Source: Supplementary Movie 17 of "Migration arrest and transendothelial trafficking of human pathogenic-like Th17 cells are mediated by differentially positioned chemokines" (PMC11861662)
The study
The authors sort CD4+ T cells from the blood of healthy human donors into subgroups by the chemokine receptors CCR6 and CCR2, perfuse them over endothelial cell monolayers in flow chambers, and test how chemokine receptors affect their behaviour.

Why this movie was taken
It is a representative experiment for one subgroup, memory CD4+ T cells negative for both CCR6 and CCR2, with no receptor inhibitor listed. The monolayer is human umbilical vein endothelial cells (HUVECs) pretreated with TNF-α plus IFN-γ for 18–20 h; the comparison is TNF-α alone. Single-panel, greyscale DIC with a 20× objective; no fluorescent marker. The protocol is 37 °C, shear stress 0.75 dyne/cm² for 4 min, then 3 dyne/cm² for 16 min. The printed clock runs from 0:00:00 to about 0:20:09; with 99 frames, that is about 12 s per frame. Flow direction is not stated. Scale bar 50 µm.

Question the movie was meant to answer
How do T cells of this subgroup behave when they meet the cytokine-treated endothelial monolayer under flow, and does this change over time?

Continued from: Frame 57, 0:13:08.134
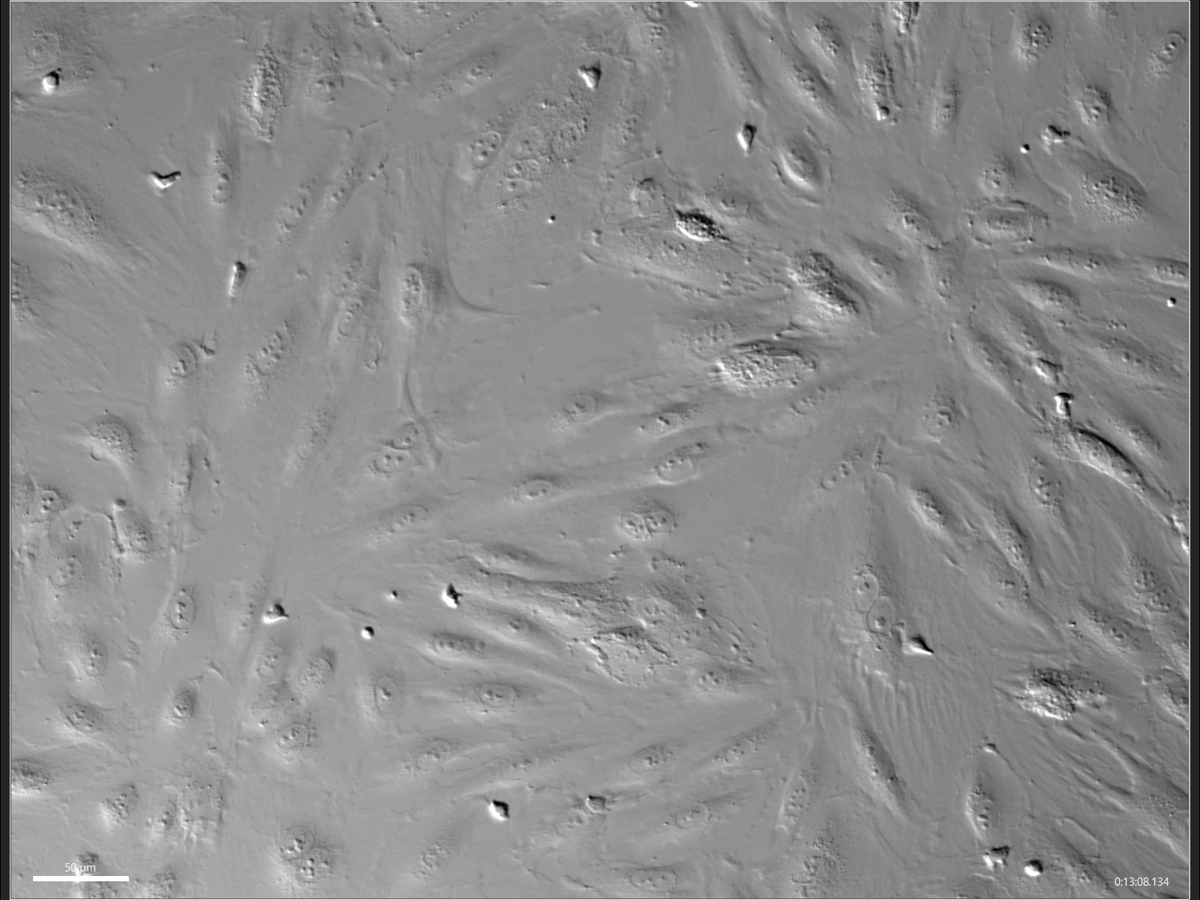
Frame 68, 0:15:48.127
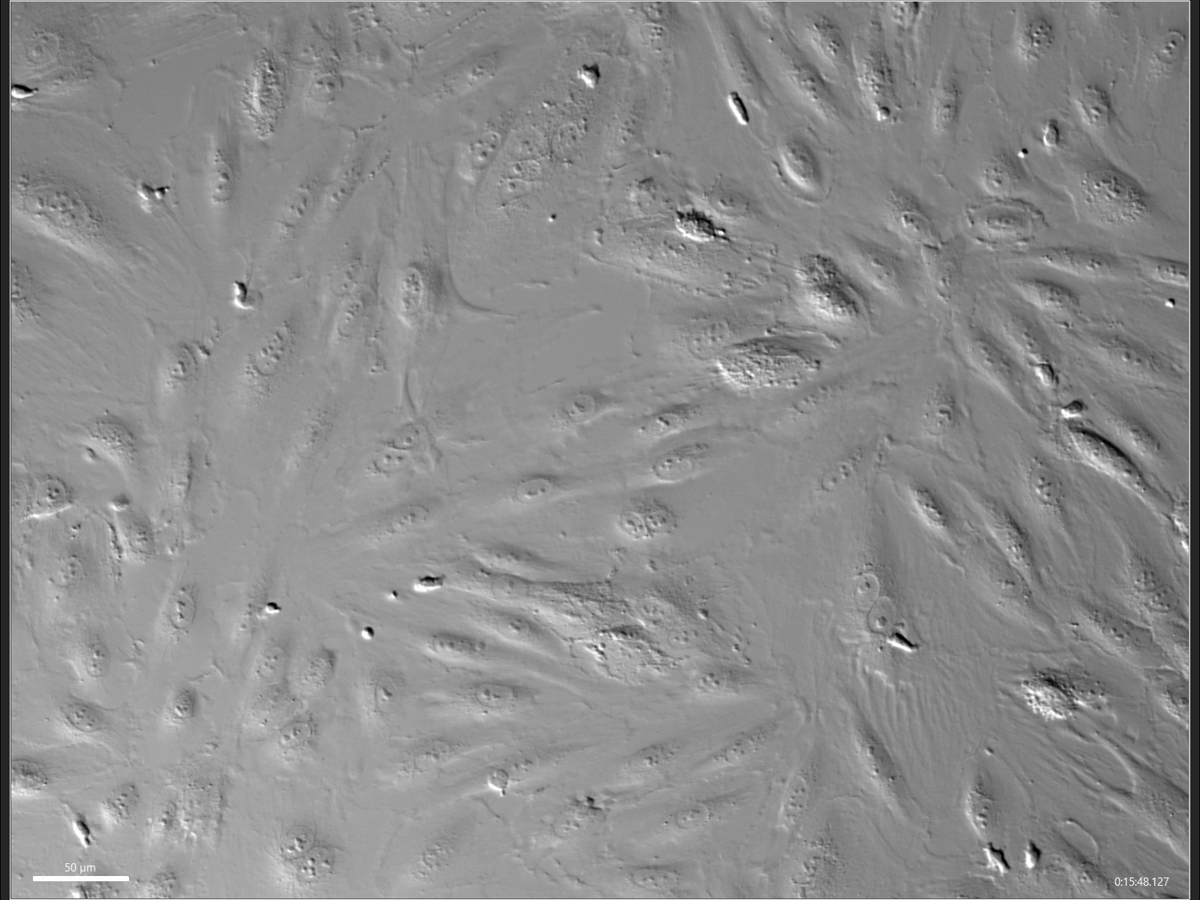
More of the adherent T cells may now be starting to pass through the endothelium, while the rest keep crawling; the main adherent cells all hold on, and I see no fresh capture. The best candidate, among the lower HUVECs, crept about 15 µm across flow with high relief, then from about 15:19 its raised body drained into a faint, ring-like outline within half a minute. Near the left side of the monolayer, a rod-shaped cell contracted and then put out a low-relief lobe that persisted beside its still-raised body. This could be a leading edge slipping under a HUVEC, or a thin lamellipodium on top. A third cell, which had been crawling upstream, slowed and shrank to a small bright body with a low patch appearing on its upstream side, a pattern expected if its front is entering first. Earlier low-relief cells recovered at least in part, so none of these is proven.

Three others elongated and moved about 9-16 µm upstream, while two went about 15-19 µm across flow, again favouring active motility over drag. The flattened cell noted at 13:08 has lost further relief in place. One HUVEC edge has become raised, probably a local ruffle or retraction, without a wider gap in the monolayer.

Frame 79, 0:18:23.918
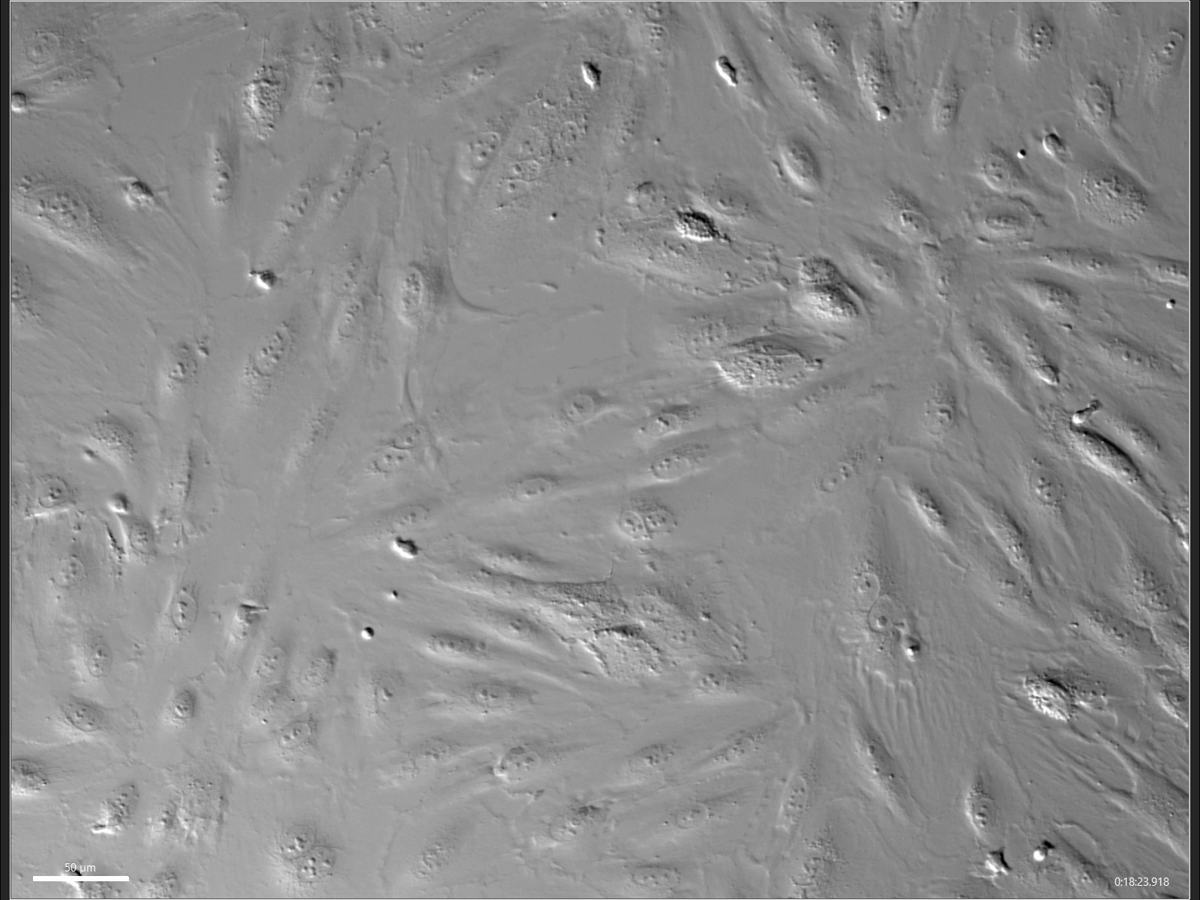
The case for transmigration is now stronger: several T cells are losing relief and staying low, while others still crawl. On the left, a cell that was small and bright at 15:48 emptied into a broad, low outline by about 16:45, keeping only a thin raised tail on its downstream side. It has stayed low since while shifting about 11 µm upstream. A body slipping under the endothelium before its tail would look like this, although very thin spreading on top is not excluded. Beside the rippled HUVEC, a rod-shaped cell shrank to a small bright knob while a low, rounded region grew beside it, as in partial passage. The low cells among the lower HUVECs have not regained relief, unlike the earlier reversals, and the outline of one now curves around a HUVEC nucleus.

Other cells keep high relief and crawl about 20 µm, one upstream and across flow, another almost straight across. A second left-hand cell, further up the monolayer, has just spread and lost relief, which may be either process. Near the lower edge, a cell that crawled in from outside the field has also flattened beside a HUVEC nucleus. I see no fresh capture or clear detachment, and no gap has opened in the monolayer.

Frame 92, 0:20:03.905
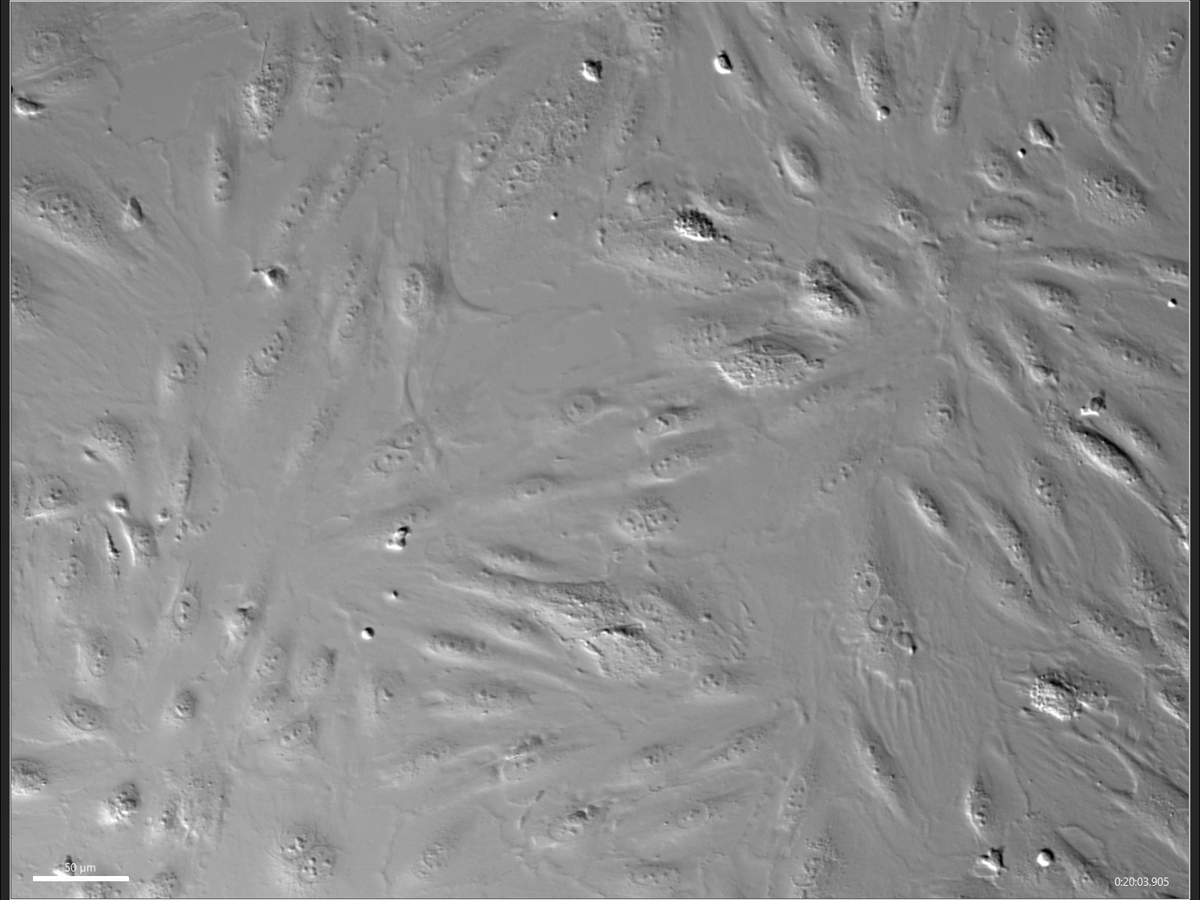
The T cells divide further between the two fates: most keep remodelling and crawling on the endothelium, while a few are probably finishing their passage beneath it. The low left-hand cell has drawn in its thin tail by about 19:06 and stays low, as expected once the last raised part follows the body under. Beside the rippled HUVEC, the bright knob of another cell has shrunk to a few micrometres at the downstream edge of a widening, faint outline, so that passage looks nearly but not quite complete. Among the lower HUVECs, one low cell has slid about 9 µm around a HUVEC nucleus without regaining relief, which suggests movement under the endothelium. The faded member of the early pair has also become low again.

The second left-hand cell, further up, gathered into a tapered, low body and moved about 11 µm across flow; whether it lies above or below is unclear. Elsewhere, a rod beside an elongated HUVEC contracted into a lumpy body, and the most persistent upstream crawler slowed, moved about 6 µm and became two-lobed. I see no clear detachment, fresh capture or gap in the monolayer.

Overall, without CCR6 and CCR2 these cells arrest, resist shear and crawl, and about five or six of some sixteen that can be followed have probably crossed or are crossing; the receptor signalling is untested here.

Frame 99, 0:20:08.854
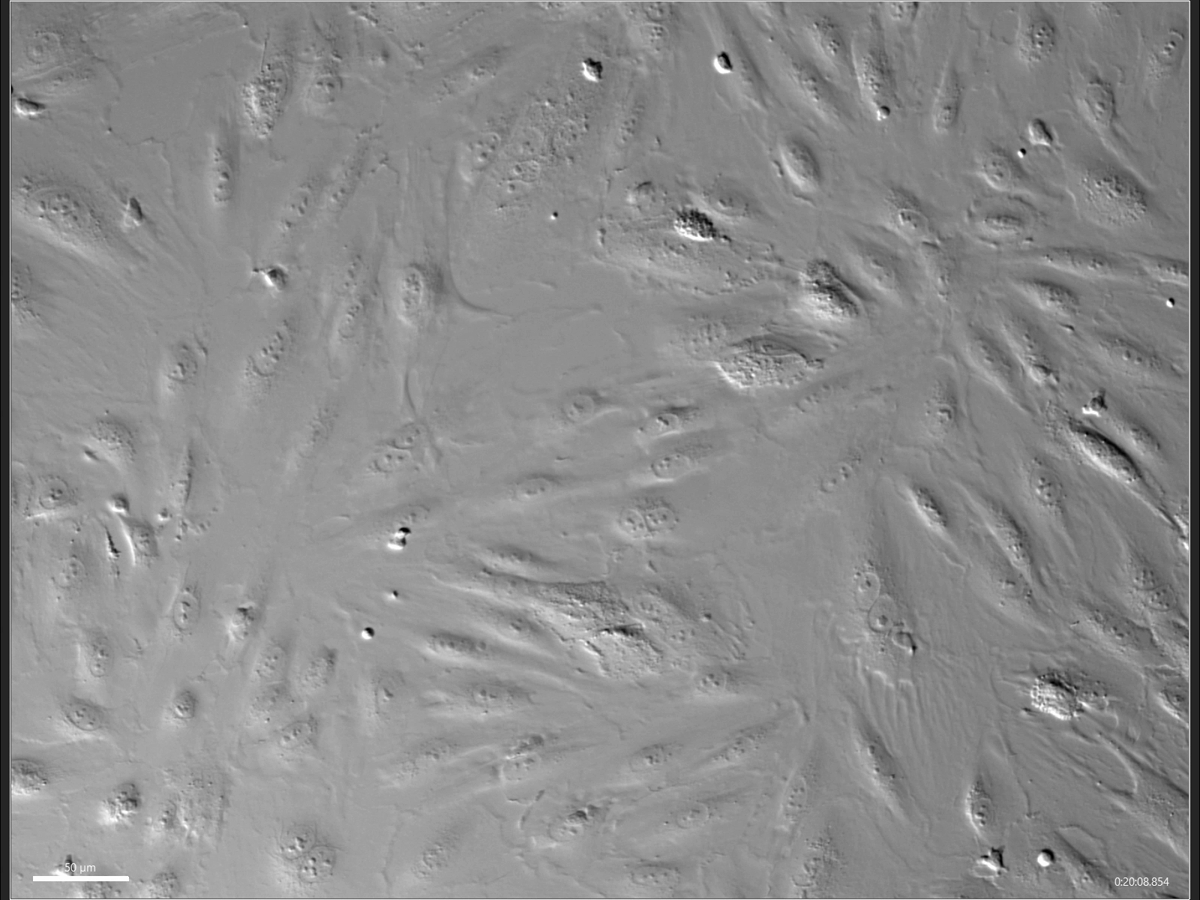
The T cells stay firmly attached, and neither they nor the endothelium changes state. The clock advances only about 5 s here, with images about 0.7 s apart. Cells crawling at the earlier 5-9 µm/min would move less than 1 µm, so their apparent stillness does not mean that migration has ended. The close sampling does show that the adherent cells are not slipping or rolling, as expected for integrin-held cells. No smeared newcomer crosses the field, so capture still appears to be over.

The lumpy cell beside the elongated HUVEC makes only slight adjustments of its outline, and the two-lobed cell keeps its shape.

The low cells on the left and among the lower HUVECs stay as they were, and the cell beside the rippled HUVEC keeps its small raised knob. This interval is too short to separate passage beneath the endothelium from thin spreading on top, so the estimate of minority transmigration remains provisional. The monolayer stays closed.

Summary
A cytokine-treated endothelium captures T cells from flow. In other work, selectins and α4 integrins slow the cells, then chemokine displayed on the endothelium activates integrins for arrest, crawling and passage.

T cells first appeared at about 0:43, and most early contacts were brief. From 1:11-1:26 a subset arrested, some polarising within 30 s, and by 4:01 many were crawling. Most withstood the shear step at about 4 min, with a few detaching by 8:25. Capture stopped, through higher shear or cell-free medium.

The retained cells then crawled at up to 5-9 µm/min, often against the inferred flow. One lost its raised body from about 7:25, partly regained relief, then became low again after 19 min. From about 15:19 several more emptied into low outlines: two among the lower HUVECs, one on the left that drew in its tail by 19:06, and one beside the rippled HUVEC that kept a small knob to the end. Some others flattened and recovered. About five or six of some sixteen cells that can be followed probably crossed or were crossing. The monolayer stayed closed.

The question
The movie answers this partly. Memory CD4+ T cells without CCR6 and CCR2 can arrest firmly (1:26-4:01), resist higher shear (6:00) and crawl for many minutes (8:25-20:04). Their behaviour does change: brief contacts, then arrest, then crawling, with probable late transmigration by a minority (15:19-20:04). That last step is likely but unproven, because loss of DIC relief can also mean thin spreading, and some such cells regained relief; in a similar HUVEC assay, passage scored by DIC was confirmed with confocal imaging (PMC5869018). One field cannot give a subgroup rate. In the paper's pertussis toxin movie of the same subgroup, about a dozen cells are on the wall at low shear but nearly all are gone by 5:49, which fits a need for Gi-coupled receptor signals; its endothelial treatment may differ. This movie alone shows neither what IFN-γ adds nor which receptor triggers arrest; CXCR3 remains a guess.

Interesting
1. Several T cells on the left and centre crawl persistently upstream; two moved about 70-80 µm between 4:01 and 15:48. One of them then stopped and lost relief, while the other turned across flow. CD4+ T cells on TNF-α-treated HUVECs also go upstream first and more randomly later, partly because upstream crawlers transmigrate sooner, and blocking LFA-1-ICAM-1 removes the bias (PMC6527389). I am confident of active crawling, moderately of direction, since flow is inferred and some cells go downstream. Test: record flow direction, track all cells, reverse flow, and block LFA-1 or α4 integrin.

2. T cells repeatedly flatten and recover, as in the cell beside a nucleus between 3:21 and 6:00, which later became the one with the lasting knob. They may be probing for permissive sites before committing. Flattening is clear; its purpose is speculative. Test: label the T cell membrane and VE-cadherin, and image in confocal z-stacks.

3. HUVECs remodel without opening gaps: one granular cell withdraws its thin lobe by about 11 min and contracts into a raised mound, another raised granular cell on the left flattens during the first 10 min, and one stays rippled beside a probable passage site. Endothelial tension might guide passage, but these few examples are weak evidence. Test: use traction-force imaging with Rho-kinase inhibition in the HUVECs, and compare cell-free flow controls.

